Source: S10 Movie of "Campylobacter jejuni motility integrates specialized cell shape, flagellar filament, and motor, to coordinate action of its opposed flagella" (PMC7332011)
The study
C. jejuni is normally a helical bacterium with one flagellum at each pole. The authors made strains whose flagellar filaments can be labelled with a fluorescent dye, and used high-speed video to ask how the two opposed flagella are coordinated during swimming and what cell shape and filament composition contribute.

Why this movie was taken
It is part of the comparison of helical and straight cells. The cells are a Δpgp1 mutant, lacking a peptidoglycan-processing enzyme needed for helical shape, in the flaA S397C (labellable flagellin) background. Green is DyLight 488 on the flagellar filaments; red is FM 4-64, a membrane dye marking cell bodies. Single panel, two-colour epifluorescence. The medium is probably high-viscosity broth with methylcellulose, but this is not stated for this movie. Field 8.1 × 15.6 µm (65 nm per pixel), 336 frames at 2.5 ms intervals, 0.84 s in total. No scale bar or clock is visible in the two frames checked.

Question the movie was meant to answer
How do straight cells swim, and what do their filaments and cell bodies do over time?

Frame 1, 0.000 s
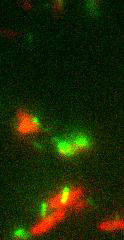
*Campylobacter jejuni* swims with one flagellum at each pole, each a rotary motor driving a long helical filament. In work on helical cells, the trailing filament pushes from behind while the leading one wraps back around the body, so both thrust the same way; reversing motor rotation can unwrap one and wrap the other. The body's helical shape is thought to help a wrapped filament come free. These Δpgp1 cells lack the peptidoglycan trimming that gives the wall its helical form, so the movie tests how filaments and body work together without it.

FM 4-64 shows mostly straight rods, as expected of the mutant. Two rod segments lie nearly end to end, about 4.5 µm overall: either a dividing cell or two neighbours. DyLight-labelled flagellin appears as short oblique segments, one crossing the upper body and one beside the lower, with a bright patch at the lower pole. These could be the in-focus turns of a filament coiled around the body, though a filament merely lying across it would look similar. Elsewhere, a compact membrane signal and bright, blurred filament signal probably come from tilted or out-of-focus cells. A single frame cannot show swimming or motor rotation; whether the segments travel along the body will help test wrapping.

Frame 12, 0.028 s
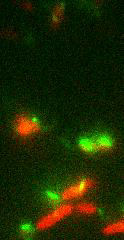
Two straight rods swim with body and trailing filament following the same path, which suggests thrust from the rear. The upper rod advances about 0.8 µm (roughly 30 µm/s), its neighbour about 0.6 µm. Their separation and different speeds show two cells, not one dividing cell. The side segment I assigned to the lower rod instead follows the upper rod's rear pole, as its trailing filament.

On the upper rod's body, DyLight signal alternates between an oblique stripe and a spot at one edge, and the spot returns after about 18 ms. This supports a coil around the body turning through the focal plane, so this straight cell probably swims with its leading filament wrapped. One turn per recurrence would be near 55 Hz, but undersampling could hide faster rotation. The lower rod's rear filament also changes shape rapidly, but no wrapped coil is evident. A blurred, filament-rich cell moves faster, near 50 µm/s, while the compact cell makes no net progress, so swimming varies between cells.

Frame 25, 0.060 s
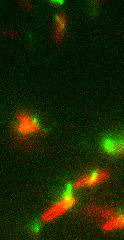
The upper straight rod keeps swimming at about 35 µm/s, and its filament signal now shows direction. On the body, DyLight stripes repeatedly appear toward the leading pole, slide rearward past mid-body as the cell advances, fade to a spot at one edge, and are replaced by a new stripe farther forward about every 16 ms. A wrapped helix turning near 60 Hz would produce this rearward wave and probably pushes fluid backward, adding to the trailing filament's thrust. This argues against a filament merely lying across the cell, although undersampling could disguise true speed and direction.

The lower rod slows to roughly 15 µm/s while its rear filament changes between spot and hook, consistent with rotation. Filament signal now bridges the two rods and overlaps the lower rod's front, so I can no longer assign all of it to the upper cell. Another rod, moving roughly 30 µm/s, shows oblique stripes on its body and brings a bright filament into view behind it, suggesting the same wrapped-and-trailing arrangement. The compact cell still makes no progress.

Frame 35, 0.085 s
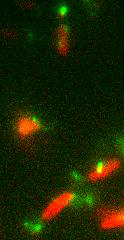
The lower straight rod has nearly stalled, advancing at under 10 µm/s, although its rear filament keeps changing shape, so the motor there is still turning. As the upper rod pulls away, the bridging DyLight signal separates: one patch follows the upper rod as its trailing filament, while the other, blurred, slides past the lower rod's front pole, switching between spot, bar and paired patches. It does not keep station with this rod, and a blurred third body has passed ahead of it toward the bottom edge, so the patch probably belongs to that swimmer. No stripes cross the lower rod's body. Drag from the close encounter could explain the stall, and so could a second filament, too dim to see, that opposes the rear one.

The upper rod continues at about 35 µm/s; its body stripe again slides rearward, becomes an edge spot and returns in roughly 17 ms, so wrapped propulsion persists without helical shape. The upper-field rod, at about 33 µm/s, likewise combines recurring oblique body stripes with a trailing filament that changes shape rapidly. The compact cell remains in place.

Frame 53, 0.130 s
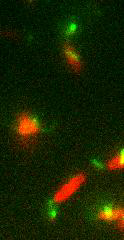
The lower straight rod recovers to about 35 µm/s soon after the interval starts, driven mainly by its rear filament, which keeps switching between bar, hook and spot behind the pole. As the rod speeds up, each view of that filament recurs more slowly, the interval lengthening from about 8 to 11.5 ms. A faster counter-rotating body would slow the filament's turning as seen in the movie, so the torque on this body may have changed, perhaps through an unseen second filament. The blurred DyLight patch moves on at about 30 µm/s and reaches the rod at the bottom edge, which supports its belonging to another swimmer; the end of that encounter could also explain the recovery. No stripes cross the lower rod's body, so its other filament may be missing or poorly labelled. The body's tilt rocks by about 10°, probably a wobble from off-axis thrust and counter-rotation.

The two striped rods keep swimming near 30 µm/s with trailing filaments. In the upper-field rod, the stripe slides from mid-body to the rear and is replaced about every 14 ms, supporting continued wrapped rotation. The compact cell's faint filament barely changes position, so that cell is probably stuck.

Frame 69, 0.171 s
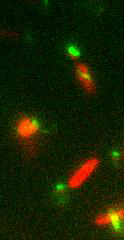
The lower straight rod now swims steadily at about 33 µm/s on its rear filament alone, as far as labelling shows. That filament alternates between a pair of spots and a spot with blurred signal below, each view recurring about every 12.5 ms. This fits a helix turning near 80 Hz, or a multiple of that. Its body stays free of DyLight stripes.

In the upper-field rod (about 36 µm/s), the body stripe moves from mid-body to the rear and returns about every 14 ms, while the trailing filament alternates between bar and blurred spot at a similar rhythm. The two filaments therefore probably turn at similar rates.

The upper rod leaves the field at the side, its own sharp trailing filament keeping pace behind it. The blurred patch that passed the lower rod is separate: it now overlies the rod at the bottom edge and slides across it, bright and changing shape, while that rod barely advances. It may look like a stripe on this rod, but a filament of another cell crossing over or under it is more likely than wrapping. The compact cell remains stuck.

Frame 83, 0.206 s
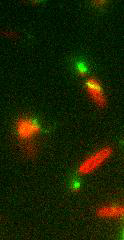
The lower straight rod swims on at about 32 µm/s, and its body now appears to rock in step with its rear filament. When the filament shows as paired spots to one side, about every 12.5 ms, the body is steeper; when it swings behind the pole as a single spot, the body tilts back by roughly 10°. This supports the idea that an off-axis filament pushes the rear pole around as it turns, although counter-rotation of the whole cell could also contribute. No stripe crosses this body.

The upper-field rod keeps its wrapped-and-trailing arrangement at about 30 µm/s, slowing toward the end of the interval. Its DyLight stripe still slides from mid-body to the rear, roughly every 17 ms, so the wrapped filament continues to drive fluid backward.

The bright filament that was crossing the bottom-edge rod separates from it and leaves the field, while the rod shifts sideways and turns with little advance along its axis. That filament therefore belonged to a passing cell, and this rod itself shows no wrapped signal. The compact cell remains stuck.

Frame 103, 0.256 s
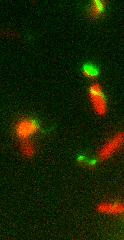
The upper-field rod slows sharply as its wrapped filament reverses. Until about 0.215 s, DyLight stripes still slide rearward along the body; from about 0.22 s each new stripe starts near the rear pole and slides toward the leading pole, recurring about every 14 ms. The stripe keeps the same tilt, so the coil has kept its handedness and turns the other way. Most simply, the leading motor has switched direction while its filament stays wrapped. The trailing filament still sends waves rearward, its recurrence shortening to about 10 ms. The two filaments now oppose each other, which explains an average near 10 µm/s and almost no advance mid-interval. In *Helicobacter suis*, opposed flagellar bundles likewise nearly cancel propulsion (PMC6158295). A braked leading motor, its coil carried round by the counter-rotating body, could look similar. The rear pole swings sideways, turning the cell.

The lower rod keeps swimming at about 31 µm/s and begins leaving the field. Its body again steepens when the rear filament lies to the side and tilts back when the filament swings below, supporting coupled rocking.

A rod entering at the top has filament signal alternating between its edges, suggesting rotation around the body, though overlap with a trailing filament is possible. The compact cell stays put while a second body segment below it comes into focus, either its own other half or a neighbour.

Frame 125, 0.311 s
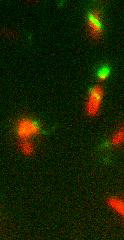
The upper-field rod is now nearly halted with its two filaments working against each other. DyLight stripes on the body keep sliding forward, from the rear pole toward the leading pole, about every 13 ms, while the trailing filament still drives rearward waves, its recurrence shortening from about 10 to 8 ms. The wrapped filament thus stays wrapped for many turns of reversed rotation. In helical cells a reversed leading filament can come free and become the trailing one; here no such exchange is visible. The body pivots about 30° around its middle with almost no advance, the front pole swinging one way and the rear pole and trailing filament the other, as unbalanced side forces would produce once forward thrust cancels.

The rod entering at the top swims at about 26 µm/s, and an oblique stripe now crosses its exposed body. This strengthens the case for wrapping over a merely overlapping trailing filament.

The lower rod slows at the field's edge from about 30 to near 13 µm/s, and its rear filament recurs faster, every 10 ms instead of 14. A similar opposition by an unseen wrapped filament is possible, though its leading pole is out of view. The compact cell and the segment below it stay together, with its faint filament nearly unchanged.

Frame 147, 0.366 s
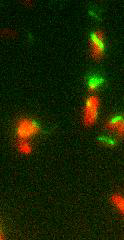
The upper-field rod creeps at about 12 µm/s, roughly a third of its earlier speed, with its wrapped filament still turning in reverse. Faint DyLight stripes continue to slide from the rear pole toward the leading pole about every 13 ms, sometimes showing as staggered signals on both edges, as opposite sides of a coil would. The trailing filament still sends waves rearward, recurring about every 7.5 ms, and the body rocks with it by up to 20°. The slight advance suggests that the trailing filament's push outweighs the wrapped filament's opposing thrust. After more than 0.14 s of reversed rotation the coil has not come off the straight body.

The rod from the top swims at about 24 µm/s. Its bright stripe moves from near the leading pole to the rear half of the body as the cell advances, while a separate, dim filament emerges behind it. This strongly supports one wrapped and one trailing filament.

At the side edge, the lower rod creeps out of view at about 15 µm/s, its rear filament sharpening into a bar every 10 ms. A second body with a different tilt and a bright DyLight stripe now comes in across it, so the stripe more likely belongs to a newly entering cell than to the lower rod. The compact cell remains stuck.

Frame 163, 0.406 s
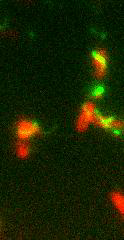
A new straight rod swims in from the side at about 20 µm/s, with DyLight stripes recurring obliquely on its body, as a wrapped filament would produce. The filament segment beside its flank is the lower rod's rear filament: it keeps its bar recurring about every 10 ms and moves outward as that rod finally leaves, while the newcomer moves inward past it.

The newcomer's pole reaches the upper-field rod, which still creeps at about 10 µm/s. That rod's faint body stripe continues to slide toward its leading pole about every 13 ms, so its wrapped filament still opposes the trailing one, which alternates between bar and spot. The rod leans over at contact, perhaps pushed, but it was already rocking.

The rod from the top gains on it at about 30 µm/s. Its bright stripe moves rearward, vanishes into an edge spot and reappears near the leading pole, supporting continued wrapped propulsion. The compact cell remains stuck.

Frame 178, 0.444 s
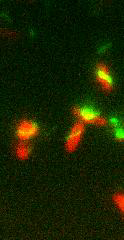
The upper-field rod is swimming fast again, at over 40 µm/s, as its wrapped filament returns to its original rotation. Between about 0.41 and 0.425 s the faint DyLight stripes on the body stop sliding forward and resume sliding rearward, so the leading motor has probably switched back and both filaments again push the same way. The trailing filament kept its rearward waves throughout, and its recurrence lengthens to about 12.5 ms, as expected if the body now counter-rotates faster. The pause, of about 0.2 s, has thus begun and ended with reversals of the wrapped filament, without unwrapping. The newcomer's contact comes at the same time, but nothing shows that it caused the switch. The rod's lean now looks more like rocking than a push, because the body repeatedly steepens and tilts back as the trailing filament changes between bar and spot.

The newcomer crosses behind this rod at roughly 30–40 µm/s, beneath or above its trailing filament. As its rear pole enters the field, a bright filament becomes visible behind it; with the earlier body stripes, this supports wrapped-and-trailing propulsion.

The rod from the top advances at about 25 µm/s. Its stripe fades toward the rear, then reappears nearer the leading pole and moves back to mid-body, continuing the rearward wave. The compact cell remains stuck.

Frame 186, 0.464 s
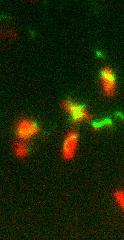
The newcomer now swims clear of the slow upper-field rod at about 45–50 µm/s, its bright filament following just behind the rear pole. This filament changes from two spots to a bar to a paired form and returns to each view about every 12.5 ms, fitting a trailing helix turning near 80 Hz or a multiple. DyLight signal at the newcomer's leading pole moves with its body, and a second stripe appears mid-body. Together they look like successive turns of a wrapped coil, so both filaments probably drive this fast run, though the other rod's trailing filament may contribute to the mid-body signal.

That rod advances at about 25 µm/s, rocking by roughly 20°, so its recovery persists without a visible change in filament arrangement.

The rod from the top slows to nearly 20 µm/s. Its stripe slips from mid-body toward the rear over 20 ms while its trailing filament recurs about every 12.5 ms. Its wrapped filament may turn more slowly, but undersampling could produce the same mismatch.

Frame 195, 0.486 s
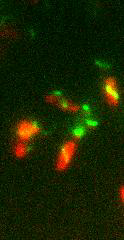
The newcomer separates from the slow upper-field rod, which shows that I misassigned some signal earlier: the newcomer's bright mid-body stripe was mostly that rod's trailing filament, since it stays behind at the rod's rear pole as the newcomer moves off. The newcomer nevertheless keeps its own fainter DyLight stripe, which changes into edge and mid-body spots that recur after about 15 ms. Its trailing filament recurs in the same time, so a wrapped filament and a trailing one, turning at similar rates, probably still drive it at about 45 µm/s.

The slow rod regains about 34 µm/s, with its trailing filament bright and a faint oblique body stripe, so passing close to a neighbour did not visibly disrupt its arrangement.

The rod from the top swims near 30 µm/s. Its rear stripe fades to an edge spot while a new one appears on the opposite edge nearer the leading pole, as neighbouring turns of one wrapped coil would. Its trailing filament flips tilt and returns about every 10 ms, apparently faster than the stripe cycle, though undersampling could mislead. The compact cell remains stuck.

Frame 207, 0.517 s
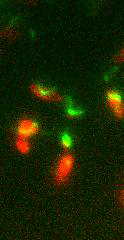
The newcomer swims clear at about 40 µm/s with its two filaments apparently cycling in step. On its body, DyLight runs through edge-and-mid-body spots, a stripe near the front and a stripe nearer mid-body; behind it, the trailing filament passes through upright spots, sideways spots and an L. Both sequences repeat about every 15.5 ms, near 65 Hz or a multiple. With the neighbour's filament now well away, the body signal must be its own, strengthening the case for wrapping.

The formerly slow rod continues at about 28 µm/s. Its trailing filament returns to a bar after about 21 ms, with the body steepest both times, which again couples rocking to rotation. This longer cycle may mean slower turning, or undersampling.

The rod from the top, also near 28 µm/s, advances past its stripe, which therefore slips from mid-body to the rear. Its dim trailing signal becomes ambiguous as another body enters behind it. The compact cell and its lower segment shift slightly together, so they are probably attached to each other but not rigidly fixed.

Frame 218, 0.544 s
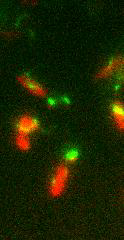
The newcomer's two filaments keep cycling together as it swims at nearly 40 µm/s. Its trailing filament passes from L to upright spots to sideways spots and repeats after about 17 ms (near 60 Hz or a multiple), while DyLight on its body repeats its edge-and-mid-body pattern. Its body steepens by roughly 15° when the trailing spots lie sideways, extending to this cell the link between rocking and filament rotation.

The formerly slow rod swims at about 32 µm/s, its trailing filament also recurring after about 17 ms.

The rod from the top shows the mismatch more clearly. A new DyLight stripe appears near its leading pole almost 50 ms after the previous one did and then slides rearward, whereas its trailing filament flips tilt and returns in about 10 ms. The wrapped filament therefore seems to turn near 21 Hz and the trailing one near 95 Hz. Extra drag close to the body may slow the wrapped filament, if undersampling is not misleading. That dim trailing signal keeps pace with this rod, resolving my earlier ambiguity.

The body entering behind it advances at about 50 µm/s with an oblique stripe, suggesting another wrapped swimmer. The compact cell remains stuck.

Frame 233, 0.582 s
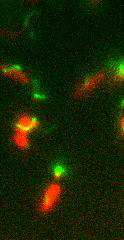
The rod that entered last now exposes its whole straight body, and it probably swims with both filaments pushing the same way. It runs at nearly 50 µm/s with an oblique DyLight stripe recurring on the body and bright, shape-changing filament signal following its rear pole. This strengthens the wrapped reading, although the departing rod from the top lies close by.

The newcomer leaves at about 37 µm/s, its trailing filament returning to paired sideways spots every 15–17 ms. Its body is steepest at those moments, so the rocking persists.

The formerly slow rod holds about 32 µm/s. An oblique stripe shifts from mid-body toward the rear, gives way to an edge spot and reappears within about 15 ms, roughly matching the recurrence of its trailing bar. The faint wrapped filament therefore probably still turns.

The compact cell and its attached segment stay stuck. A faint rod near the upper edge also barely moves while a nearby filament changes curvature, but I cannot confirm that the two belong together.

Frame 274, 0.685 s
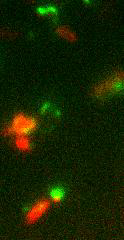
The formerly slow rod pauses a second time, and again its wrapped filament has reversed. From about 0.59 s the faint DyLight stripes on its body slide from the rear pole toward the leading pole, recurring about every 17 ms at first and 14 ms later, while its speed falls from over 30 to about 15 and then 7 µm/s. The trailing filament still sends waves rearward, now recurring about every 9–10 ms, and the body rocks with it by about 20°. So the leading motor has probably switched again while its filament stays wrapped, setting the two filaments against each other. Signal that reaches the front flank fits the coil's edge as it turns; nothing shows it lifting free.

The fast rod, now clear of its neighbour, keeps an oblique body stripe that slides rearward and a shape-changing trailing filament at about 50 µm/s, strengthening its wrapped-and-trailing reading. It passes over or under the compact cell without obvious slowing. The compact cell barely moves, its filament having stayed curved along one edge until the overlap.

Near the top, another rod comes into focus at about 25–30 µm/s, its trailing filament changing from bar to V to paired spots; wrapping is unclear. The newcomer has left.

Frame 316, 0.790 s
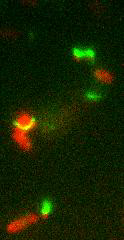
The formerly slow rod keeps creeping at about 12 µm/s with its wrapped filament still turning in reverse. Faint DyLight stripes slide toward the leading pole about every 14 ms, alternating with signal on one flank, until they become too dim to follow near the end. The trailing filament stays at the rear pole, its waves running rearward and recurring about every 9 ms, so the two filaments continue to oppose each other. The coil has now stayed on the body through almost 0.2 s of reversed rotation, as in the first pause.

The rod from near the top accelerates to about 35 µm/s behind a trailing filament that switches between bar, V and stacked spots. Faint signal appears on either flank, so a dim wrapped filament is possible. Its body looks shorter late on, probably tilting out of plane.

A blurred rod crosses at nearly 40 µm/s; its trailing filament follows at the same speed, sharper than the body, so it probably swims obliquely through the focal plane.

The fast rod has left, exposing an almost unchanging filament arc around the compact cell's lower edge. This fits an upright, stuck cell with a coil turn seen end-on, its motor probably jammed or idle.

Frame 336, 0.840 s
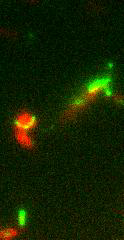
The formerly slow rod recovers abruptly to about 32 µm/s as it leaves at the bottom. Its trailing filament, passing from bar to spot to bar, now recurs about every 14 ms instead of 9, the same lengthening that accompanied its first recovery. DyLight on the remaining body switches between flank and mid-body and seems to drift rearward, which fits the wrapped filament returning to its original rotation, though too little body is left to be sure. The body rocks by roughly 15°.

The rod from near the top exits at about 37 µm/s. Its bright trailing filament follows, cycling through bar, stacked spots and V, while its foreshortened body suggests a tilted path.

The blurred rod now makes little net progress as it sharpens. A filament segment stays near its upper pole and a stripe appears on its body, so it may be wrapped, but the departing filament overlaps it and assignment is uncertain. The compact cell's filament arc is unchanged.

Over 0.84 s, straight cells swam well while wrapped-and-trailing, but the cell followed longest paused twice when its wrapped filament reversed and stayed wrapped. That supports the idea that helical shape helps a wrapped filament come free, although one cell without a helical comparison cannot establish it.

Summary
*C. jejuni* swims with a rotary flagellum at each pole. In most straight Δpgp1 rods here, the trailing filament seems to push from behind while the leading one wraps the body and drives fluid rearward. From 0.03 to 0.13 s, DyLight stripes slid rearward along the upper rod as it swam at 30–35 µm/s. The upper-field rod, followed longest, alternated runs and pauses. It ran at about 30 µm/s while its body stripes slid rearward, slowed to about 10 µm/s at 0.22 s when they began sliding forward, and ran again from about 0.42 s when they returned to rearward. The same reversal and slowing recurred at 0.59 s, with recovery near 0.79 s. Throughout, its trailing filament kept sending waves rearward and the wrapped filament stayed wrapped. A newcomer swam at about 40–50 µm/s with body and trailing signals cycling every 15–17 ms. The lower rod swam at 31–35 µm/s with only its rear filament visible, but also slowed twice while that filament kept turning. Several bodies rocked by 10–20° in step with their trailing filaments. The compact cell, probably stuck upright, kept a nearly unchanging filament arc.

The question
Straight cells swim well, mostly at 25–50 µm/s, with one filament trailing and, in several cells, another wrapped. The best evidence for wrapping is the rearward stripes on the upper rod, the rod from the top and the isolated newcomer. They also pause: in the upper-field rod the wrapped filament reverses, fails to unwrap and works against the trailing filament until it reverses back. This matches the run-pause-run swimming the study describes for these mutants, and is what would be expected if helical shape helps a wrapped filament come free. The pause was resolved in only one cell, no helical cells appear for comparison, and overlapping filaments made some assignments uncertain. Motor direction is inferred from the stripes' travel, not seen directly.

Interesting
1. The upper-field rod paused twice, for about 0.2 s each, exactly while its body stripes ran forward (0.22–0.42 s and 0.59–0.79 s). A switch of the leading motor with the filament still wrapped is the likeliest cause. I am fairly confident of the reversal and less so of the motor state, since a braked motor carried round by the counter-rotating body could look similar. Comparing straight cells with and without CheY would test it: without switching, the pauses should vanish.

2. The lower rod swam at 31–35 µm/s with no body stripe (0.13–0.26 s), yet slowed near 0.07 s and again at 0.28–0.37 s, its rear filament recurring faster each time. An unlabelled or dim wrapped filament that reverses would explain this, but so could encounters with neighbours. My confidence is low. Labelling both flagellins, or checking filament number by electron microscopy, would test it.

3. In the rod from the top, body stripes cycled in about 47 ms and the trailing filament in about 10 ms, whereas the newcomer's two cycles matched. Drag close to the body may slow a wrapped filament. My confidence is low, because undersampling could create the mismatch. Imaging above 1,000 frames per second at several viscosities would test it.

